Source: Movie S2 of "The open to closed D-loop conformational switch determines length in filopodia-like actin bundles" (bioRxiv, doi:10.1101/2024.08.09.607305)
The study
The authors grow filopodia-like structures (FLS), bundles of parallel actin filaments, without cells, by adding Xenopus laevis egg extract to a supported lipid bilayer containing PI(4,5)P2. They test antibodies from an earlier screen for effects on FLS shape, to learn how bundle length is controlled.

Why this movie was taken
To follow old and new actin separately. Fluorescently labelled actin across the field was bleached just before filming, so actin already present is dim and actin added later is brighter. Columns: R347 (control antibody), mAb2, mAb6. Top row: clock 05:00 to 15:00 after the assay starts; bottom row: 25:00 to 35:00 (the caption says 5 min for both rows, apparently an error). Side views (x-z maximum projections, spinning disk confocal); the bilayer should be at the bottom. The colours appear to show actin intensity, dark blue low to yellow-white high (inferred). One frame every 20 s. Scale bar 10 µm.

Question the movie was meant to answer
How do the bleached and newly added actin change over 10 min, and does this differ between antibodies or between the early and late periods?

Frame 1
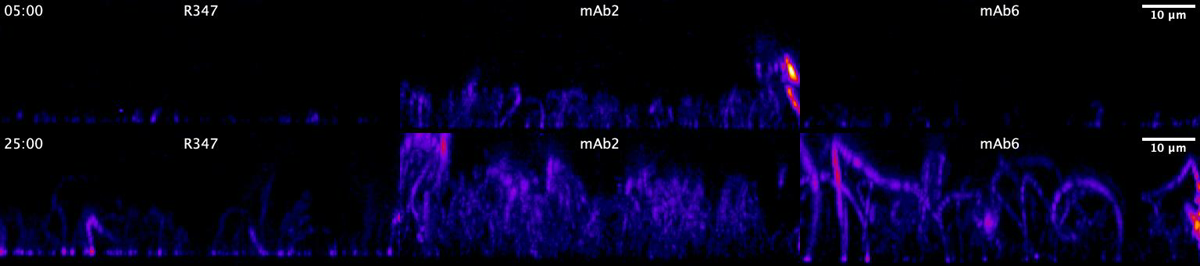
Each filopodia-like structure is a bundle of parallel actin filaments rooted in the bilayer. In earlier work on this system, PI(4,5)P2 recruits proteins from the extract that nucleate and elongate actin, including N-WASP with Arp2/3, formins and Ena/VASP, while fascin crosslinks the filaments. Barbed ends face the membrane, so new subunits should enter at the base and push older actin upward. Bundle length then depends on the balance between assembly there and loss along the shaft or at the far end. Bleaching tests this: fresh actin should form a bright band rising from the bilayer, and the dim older actin above should either persist or disappear.

At 5 min, R347 and mAb6 show mainly small membrane foci and short stubs, probably young assembly sites, whereas mAb2 already supports a dense layer several micrometres tall. At 25 min, R347 has bright basal foci beneath faint, curved shafts, as expected if new actin is entering at the membrane. The mAb2 bundles form a tall, crowded thicket, and mAb6 bundles are long, thick and looping. Signal remains along these shafts, probably because bleaching was incomplete, so brightness alone does not yet mark new actin. One frame cannot show whether longer bundles assemble faster or disassemble more slowly.

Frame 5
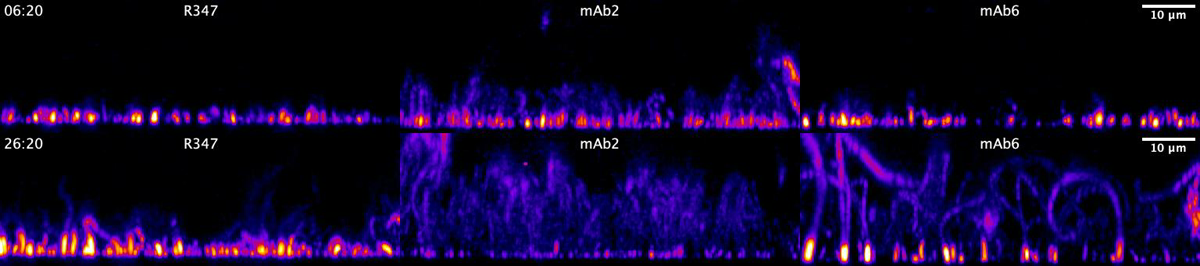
Fresh actin is entering at the membrane, supporting barbed-end assembly at the bases. Within 20 s the foci start to brighten, and they strengthen through 80 s, while the shafts above show no comparable recovery. In early R347 and mAb6, existing foci recover in place, so the same assembly sites stay active. Early mAb2 gains a bright basal layer beneath its older, dim actin.

The late bundles now diverge. R347 bases recover strongly, and mAb6 builds intense segments a few micrometres tall at the feet of its thick bundles, whereas mAb2 regains only weak, scattered basal signal. The late mAb2 thicket therefore probably isn't tall because of fast ongoing assembly; rapid earlier growth or slow disassembly fits better, although monomer depletion could also limit incorporation.

Older mAb2 and mAb6 shafts largely persist. One R347 shaft loses its curved distal end, which could be disassembly or movement out of view. Basal brightening alone could also reflect local turnover, so continued upward spread is the test of elongation.

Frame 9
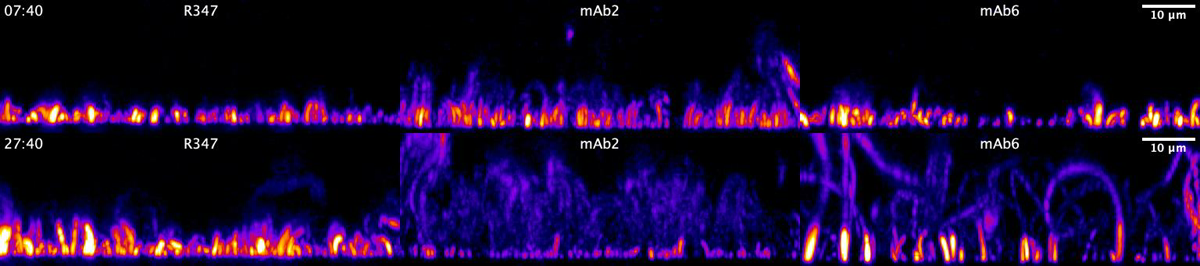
The bundles are now elongating from their membrane ends, passing the test set earlier: new actin doesn't just recover in place but spreads upward as a lengthening segment. In late mAb6, the bright feet grow from about 3 to 5-7 µm in 80 s, roughly 1.6-2.6 µm/min, beneath dimmer old shafts. The crest of the large arch rises by more than 1 µm, as expected if basal insertion pushes the whole bundle. Late R347 bundles also extend bright segments upward, by about 1-1.5 µm, so the control is assembling actively despite being short. Much of its older actin is very faint or missing, whereas thick mAb6 shafts persist. That suggests mAb6 mainly helps bundles retain actin, although R347 shafts bending out of the imaged slab could add to the contrast.

Late mAb2 keeps its thicket while most of its bases stay a band 1-2 µm tall. A few bundles nevertheless extend fresh segments to about 4 µm, so assembly is sparse rather than absent.

All three early fields gain height. The fresh layer rises by about 1 µm in R347 and mAb6 and about 1.5 µm in mAb2; some mAb6 stubs tilt and bend.

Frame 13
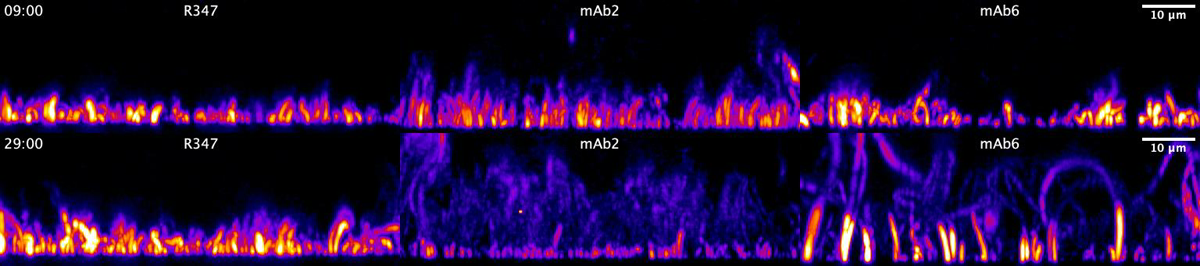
The late mAb6 bundles keep inserting actin at the membrane. Their fresh segments lengthen by about 2-3.5 µm in 80 s on the main bundles, close to or above the earlier rate. The older arches above persist but are not static: the crest of the largest rises by another 1-1.5 µm as fresh actin enters its rooted leg. Assembly is therefore adding to retained actin and pushing it outward.

In late R347, the fresh layer still rises by about 1 µm, so assembly continues to outrun loss near the membrane. Most of the old actin higher up has gone: a faint overhead arch fades within about 40 s, although at least one dim cap remains above a fresh base. Drift or bending out of the slab could still explain that arch.

Late mAb2 remains a standing thicket with most fresh actin confined to the base. One segment is behaving differently: its top climbs from about 4 to 6 µm while the signal behind it weakens, as if a burst of incorporation is being carried up the bundle.

Early R347 gains nearly 1 µm and early mAb2 and mAb6 about 1 µm. An early mAb6 stub tilts over to meet its neighbour in a pointed arch, perhaps the start of bundle merging through crosslinkers such as fascin.

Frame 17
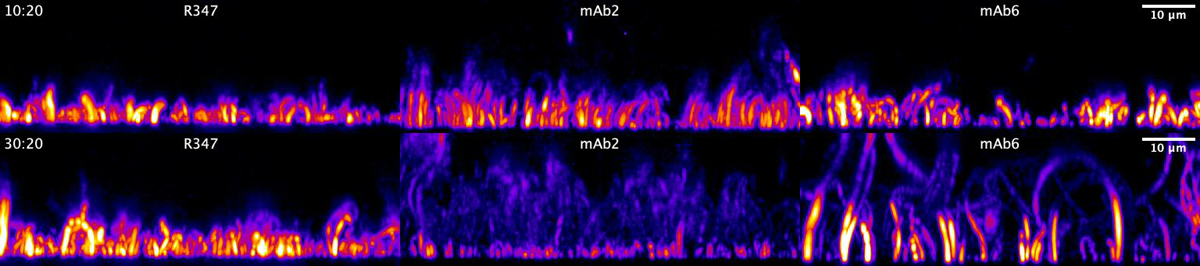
The late control layer stops rising. In R347, the fresh layer holds at about 5 µm although its bases stay bright, so basal assembly and losses through disassembly, bending or toppling are near balance there. Individual bundles still differ: a bent shaft straightens as its fresh base and dim cap rise together by roughly 1-2 µm, then nearly stall. Its cap isn't rapidly stripped, so loss of old actin varies between bundles. Straightening could account for part of the rise. A second tall bundle brightens at the field edge, but may have swung into view.

Late mAb6 segments continue lengthening beneath persistent arches, by about 1.5-2 µm. On the large arch that is a slowdown, from about 2.7 to 1.6 µm/min.

In late mAb2, the rising segment now stands clear of the membrane, with dimmer actin below it. Its base is therefore still inserting actin, but less than in the earlier burst. Another bundle extends its fresh segment to about 6 µm, while the rest of the thicket hardly changes.

Early R347 isn't static: one bundle grows from about 5 to 6.5 µm. Early mAb2 and mAb6 deepen their fresh layers by about 1 µm, with mAb6 stubs bending as they grow.

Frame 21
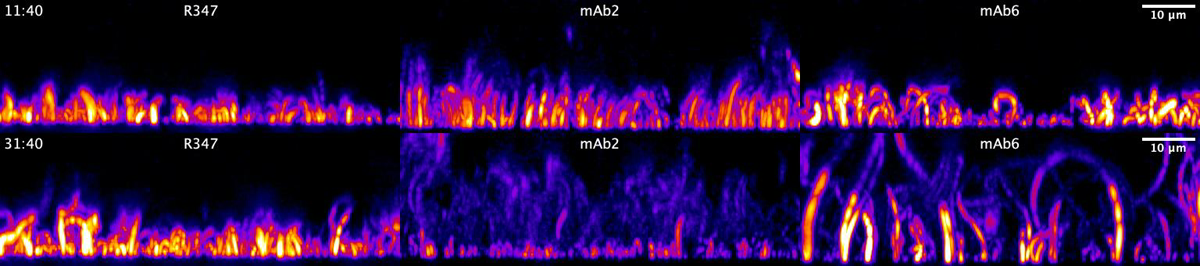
The late R347 bundles hold a rough balance, with old tips surviving on some and fading on others. Where several bundles converge into one shaft, probably zippered by fascin, the fresh zone climbs 1-2 µm in the first 40 s and then stalls. The dim tip rises by about 1 µm with it and then sinks back, leaving the old segment only slightly shorter; loss at the tip is possible but not shown. The tall bundle at the field edge leans over as its old cap fades, so its lower height partly reflects tilting. A bundle on the other side drops by almost 3 µm and recovers within 40 s, probably by swinging out of the slab and back, so brief height losses are not evidence of disassembly.

Late mAb6 bundles still extend fresh actin beneath persistent shafts, by roughly 2 µm on the large arch and apparently more on a neighbour that also shifts. In late mAb2, the detached-looking fresh segment rises another 2 µm at about 1-1.4 µm/min. A neighbouring bundle extends to nearly 8 µm, while the rest of the thicket barely changes.

In early mAb6, one bent stub curls into a closed-looking loop, probably because a growing or flexible bundle buckles or its tip attaches elsewhere, and the layer gains about 1 µm. Early R347 and mAb2 gain somewhat less.

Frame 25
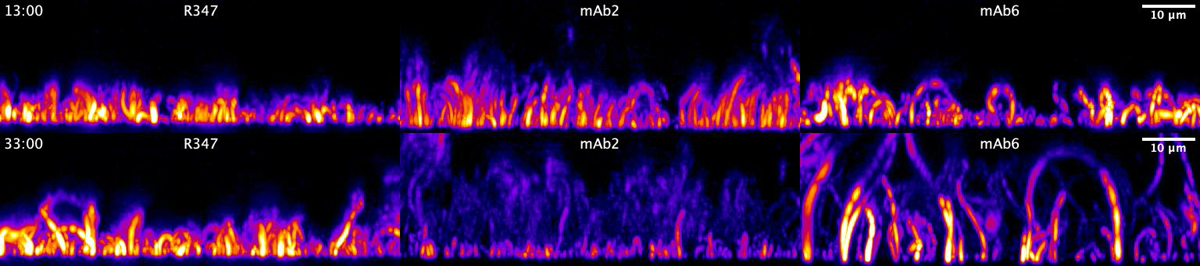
The bundles are changing shape as they grow, so height alone now misjudges how much actin they hold. In early mAb6, a thick bundle about 4 µm long pivots from a slant to nearly flat over about 60 s while staying bright and roughly straight. It is falling over, not disassembling, probably because its anchorage is weak or its neighbours pull on it. The nearby loop rises by about 1 µm and opens into an arch, as expected if its bundle is still lengthening.

In late R347, a tall bundle near the side opposite the earlier leaning one carries its fresh zone up by roughly 2.5 µm as its hooked end straightens. Basal insertion is extending it, though straightening adds to the rise. The converged shaft first stands up again, its dim tip reaching about 17 µm, higher than before. Its old actin had therefore not simply been lost. The supporting bundles then splay beneath a dim, persisting arch.

The large late mAb6 arch extends its fresh segment by about another 2 µm beneath retained actin. One late mAb2 bundle reaches nearly 9 µm of fresh actin, while the segment that lifted off stops rising and the surrounding thicket holds. The early R347 and mAb2 layers gain only about 0.5-1 µm.

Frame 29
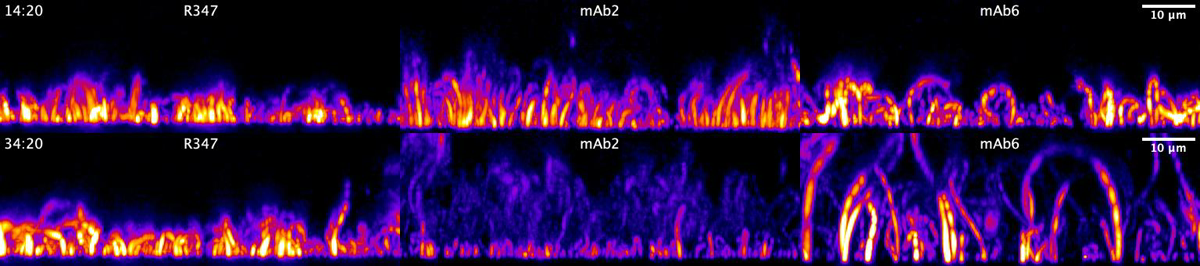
The late control bundles are collapsing sideways while still full of fresh actin. In late R347, the slanting bundle beneath the dim arch tips to nearly flat over 40-60 s and stays bright, so it loses height by toppling, not disassembly. Weak crosslinking to its neighbours probably lets it fall. The arch sinks and narrows as its supports shift, with only slight fading. The tall bundle on the other side stands up and gains about 1.5-2 µm, showing a thin dim tip above its fresh zone. The fresh zone itself hardly rises, so much of this gain is probably straightening, and old actin survives at the tip.

Late mAb6 bundles keep inserting actin at the membrane. The clearest fresh segments, including that on the large arch, lengthen by roughly 2 µm beneath persistent shafts.

Early R347 also bends: one shaft folds down toward the bilayer while its neighbour rises by 1-2 µm. A small early mAb6 stub tilts or shortens. The early fresh layers still deepen by about 0.5-1 µm, including mAb2. The late mAb2 thicket keeps its height and brightness, so slow loss still fits; one of its bundles continues to elongate slowly.

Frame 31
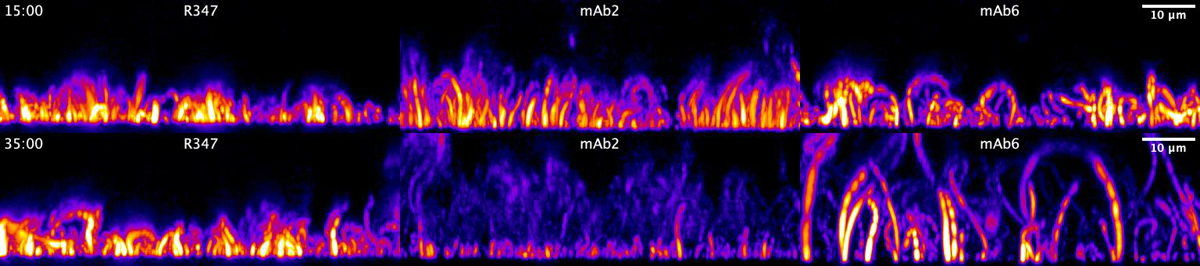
The late mAb6 bundles are still being pushed up from the membrane. On the large arch, several bright marks along the shaft move up together by about 1-1.5 µm in 40 s, and the fresh front advances with them. Their near-constant spacing and their rate, close to the 1.6 µm/min of the preceding minutes, suggest basal insertion carrying the bundle, though some sliding or bending is possible. The old actin overhead persists.

The tall late control bundle loses about 4 µm of height within 40 s. Its bright fresh zone drops by about 2 µm along with the dim older tip, and the remaining shaft looks hooked. Bending or tilting out of the slab therefore fits better than disassembly from the tip alone, though some loss there isn't excluded.

In early mAb6, a kinked stub folds over and splays into two arms, while a hairpin nearby closes into one shaft, probably by crosslinker zippering or turning edge-on. Both mAb2 periods change little.

By the end, fresh actin has built up strongly in all three early columns and in late R347 and mAb6. Late mAb2 stands out by retaining its old actin undimmed above a fresh band mostly 2-3 µm tall, with only a few bundles carrying longer fresh segments.

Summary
Membrane-bound assembly sites build filopodia-like bundles by inserting actin at their bases, while bundle length also depends on how long older actin survives. Recovery began at the bilayer within 20-80 s of bleaching and then spread upward. From 5:00 to 15:00, all three columns grew steadily: the fresh layer averaged about 4 µm in R347, 5 µm in mAb6 and 7 µm in mAb2 by the end, with mAb6 stubs bending into arches. From 25:00 to 35:00, R347 assembled actively until about 29:00, then its layer levelled off near 5 µm as old shafts disappeared and bundles bent or toppled. In mAb6, fresh segments lengthened by roughly 1-2.7 µm/min beneath persistent arches, slowing with time and reaching about 19 µm on the largest. The mAb2 thicket kept both its height and the brightness of its old actin. Most of its bases regained only a 2-3 µm band, but a few bundles elongated, one to about 10 µm.

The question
Partly answered. New actin enters at the membrane and extends upward (7:40, 10:20; 27:40, 30:20), clearest in late mAb6. Early on, all three columns incorporate strongly, and mAb2 has the deepest fresh layer and retains old actin above it (13:00, 15:00). Late, R347 renews its short bundles while most old actin disappears, as it also does in the second control field of Movie S1; mAb6 combines strong assembly with retention; mAb2 retains old actin and adds little (27:40 to 35:00). Incomplete bleaching, bundles swinging out of the slab and mAb6 arches leaving the field limit rates of loss. One field per antibody, without replicate quantification, cannot establish how consistent the antibody effects are or their molecular causes.

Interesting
1. mAb2 bundles switch from strong early incorporation to little late. Their dense actin may have depleted monomer, or many barbed ends may have become capped or lost elongation factors. A few bundles still elongating at roughly 1 µm/min argue that monomer is not exhausted, and in untreated assays N-WASP, Ena, VASP and fascin are not appreciably depleted (PMC7980258). One fresh segment lifted off the membrane with dimmer actin behind it, so individual sites can weaken. The difference is clear, the cause uncertain. Adding labelled monomer or fresh extract at 25 min, while imaging Ena/VASP and formins, would separate these.

2. The largest late mAb6 arch looks like one bundle rooted at one foot. At 25:00 its far end curls back as a tip that does not reach the bilayer. Fresh actin then enters only the rooted leg while the traced arch lengthens from about 26 to 43 µm and its crest rises by about 7 µm. Later the far end meets separate, newly growing bundles. I am fairly sure of the single growing foot, less of whether the tip fuses with those neighbours. Full 3D tracking with barbed-end markers would test this.

3. Bundles bend, topple and form arches, in early mAb6 as well as late R347. Crosslinking or anchorage may limit upright height separately from actin content. Shape change is clear, though movement through the slab contributes: one control bundle dropped by almost 3 µm and recovered within 40 s. Varying fascin and measuring 3D contour length and bending would test this.

